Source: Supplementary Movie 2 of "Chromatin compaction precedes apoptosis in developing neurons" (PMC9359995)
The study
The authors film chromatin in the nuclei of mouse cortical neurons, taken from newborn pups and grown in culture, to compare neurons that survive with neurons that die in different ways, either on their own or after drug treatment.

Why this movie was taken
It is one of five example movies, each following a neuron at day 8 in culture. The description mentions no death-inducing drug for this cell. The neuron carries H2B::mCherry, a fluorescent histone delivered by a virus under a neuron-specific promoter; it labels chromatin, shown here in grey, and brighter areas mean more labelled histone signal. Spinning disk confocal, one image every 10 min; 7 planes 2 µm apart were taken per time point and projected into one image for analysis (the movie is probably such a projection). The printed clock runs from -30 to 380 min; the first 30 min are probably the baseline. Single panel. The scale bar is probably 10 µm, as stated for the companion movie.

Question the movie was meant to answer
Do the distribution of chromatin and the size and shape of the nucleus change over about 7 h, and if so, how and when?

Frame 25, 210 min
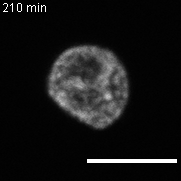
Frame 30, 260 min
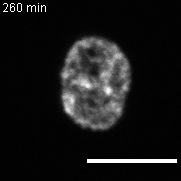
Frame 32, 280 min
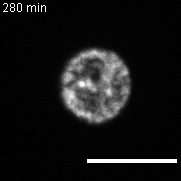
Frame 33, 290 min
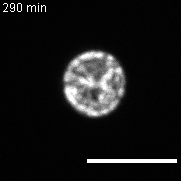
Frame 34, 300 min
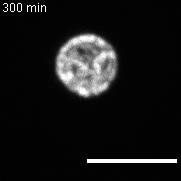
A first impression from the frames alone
The pre-collapse squeeze is one-sided: one flank advances while the opposite edge and the compact focus stay almost still. Seen, by rough reading of the frames: from 210 to 270 min one lateral edge moves inward by nearly 2 µm, while the opposite edge and the compact focus hardly move laterally. The chromocenter band approaches the focus by roughly a third of their separation, yet the strip beyond the focus does not narrow. Chromatin is therefore compressed unevenly. Inference: a local push or contraction on one side against an anchored side, rather than uniform volume loss or symmetric constriction. The notes describe squeezing but not this asymmetry.

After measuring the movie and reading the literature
Dying neuron's nucleus narrows mainly from one side
In one dying neuron, in the hour before its nucleus collapsed, the left edge moved in by about 2 µm while the right edge barely moved sideways and chromatin was squeezed more on the left, but living nuclei sometimes show equally uneven deformation and the cause was not tested.

This rests on one nucleus and one event. Two things limit it. The tests that would settle the cause (raw stacks, neighbouring nuclei, cytoskeletal markers, myosin inhibition) cannot be run here. And when I measured the surviving control nucleus in the same way, it reached the same left-right contrast in chromatin strain in 4 of 36 overlapping one-hour windows, with one squeeze-like window among 12 spaced ones.

What the first reader saw is nevertheless there. Between 210 and 270 min the left edge advances about 2 µm at mid-height while the right edge shifts sideways by only a few pixels. The compact focus keeps its horizontal position. The distance from left edge to focus falls by 28%, from focus to right edge by 4%. Chromatin is compressed by about 28% in the left half and 8% in the right. A computer-deformed copy with the same average deformation shows no such gradient, so tracking error does not explain it, and drift cannot change distances between landmarks.

Two corrections matter. Projected area is flat: the nucleus narrows by about 10% and lengthens by about 12%. And the 'still' side is still only sideways: the focus and right rim slide up about 6 px, the left flank slides down about 12 px, and the upper right edge moves outward. This is uneven shear and stretch. In the next frame the nucleus rounds up, its left edge moves back out and its area drops by 20%.

An uneven load from outside the nucleus, later released, fits best, but it may be ordinary cell motion. A local push against an anchored side is inferred and not favoured over the alternatives. A rigid roll could also match both outlines, though it would need at least about 31-57° of rotation, which fits poorly with features that can be followed through every step and an in-plane rotation of under 2°. Uneven stiffness under an even load would look the same.

None of the four other movies shows a sustained squeeze before collapse. One staurosporine nucleus collapses without it, the other is mostly untrackable, and the necrotic one shrinks almost evenly.

The paper shows this nucleus in Fig. 1b,c, but the passages I read measure area and texture only; Figs 2-5 and Supplementary Fig. 5 add nothing on asymmetry. Directional deformation of a dying nucleus held on its other side is already described in fly epithelium. What remains is a careful description of one neuron.

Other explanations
1. Ordinary non-uniform nuclear deformation and movement that happens to fall in this hour, about 25%. For: the control nucleus reaches the same contrast in 4 of 36 windows and one squeeze-like window. Against: here the left edge advances steadily for six frames and is followed by rounding and collapse.
2. 3-D roll seen in projection, about 20%. For: a rigid ellipsoid can reproduce both outlines exactly; flanks slide in opposite directions; integrated signal rises 18%. Against: with axes up to 110 px it needs at least about 31-57° of rotation, including 10-26° in the image plane, whereas fitted in-plane rotation is 1.6°; features are followed through all steps, with step correlations 0.80-0.99, mostly above 0.9. Not excluded; outlines only were modelled, and an unbounded fit was degenerate.
3. Even load on a nucleus of uneven stiffness: cannot be separated from uneven load; about 20%, overlapping. Outer-third brightness is similar on both sides, no support for a denser right side, but stiffness was not measured.
4. Uniform shrinkage or symmetric squeeze plus drift, about 5%: fails the synthetic control, and area is flat.
5. Tracking artefact, about 5%: edges, patches and flow agree.

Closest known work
Nearest, PMC8508646 (review; passages opened): in Drosophila leg epithelium a myosin cable deforms one surface of the apoptotic nucleus while basal adhesions hold the other side, before fragmentation. Same: directional deformation of a dying nucleus with a held side. Different: fly epithelium, cytoskeleton imaged and cut; no chromatin displacement map described in the passages read. Left as new: only the description of uneven chromatin compression at constant projected area in one cultured neuron.
PMC5348499 (passages opened): myosin IIA and contraction in H2O2-treated PC12 cells and neurons; no directional nuclear deformation in the passages read.
PMC10786458 (abstract only): chromatin strain maps by image velocimetry in heated cells; same kind of method, not apoptosis.
PMC9359995 (source paper; passages opened): compaction before shrinkage, no asymmetry.
PMC2171584 (apoptotic nuclear disintegration by actomyosin): could not be opened.

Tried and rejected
- Symmetric squeeze plus drift: rejected by the synthetic control.
- Strain contrast as a mark of dying: not supported, because the control reaches it in 4 of 36 windows.
- Background as drift reference: no usable structure.
- Greater mean brightness building up on the advancing side: not found; thirds 95/87/89 to 112/104/106.
- x-axis thirds unstable in the middle; compression-axis fits used.
- One template at the top jumped in its first step and was discarded.
- First dense-flow run gave no output; the all-movie window run stopped after two movies and was completed with fewer windows.
- First roll model gave absurd axes; bounded version used.

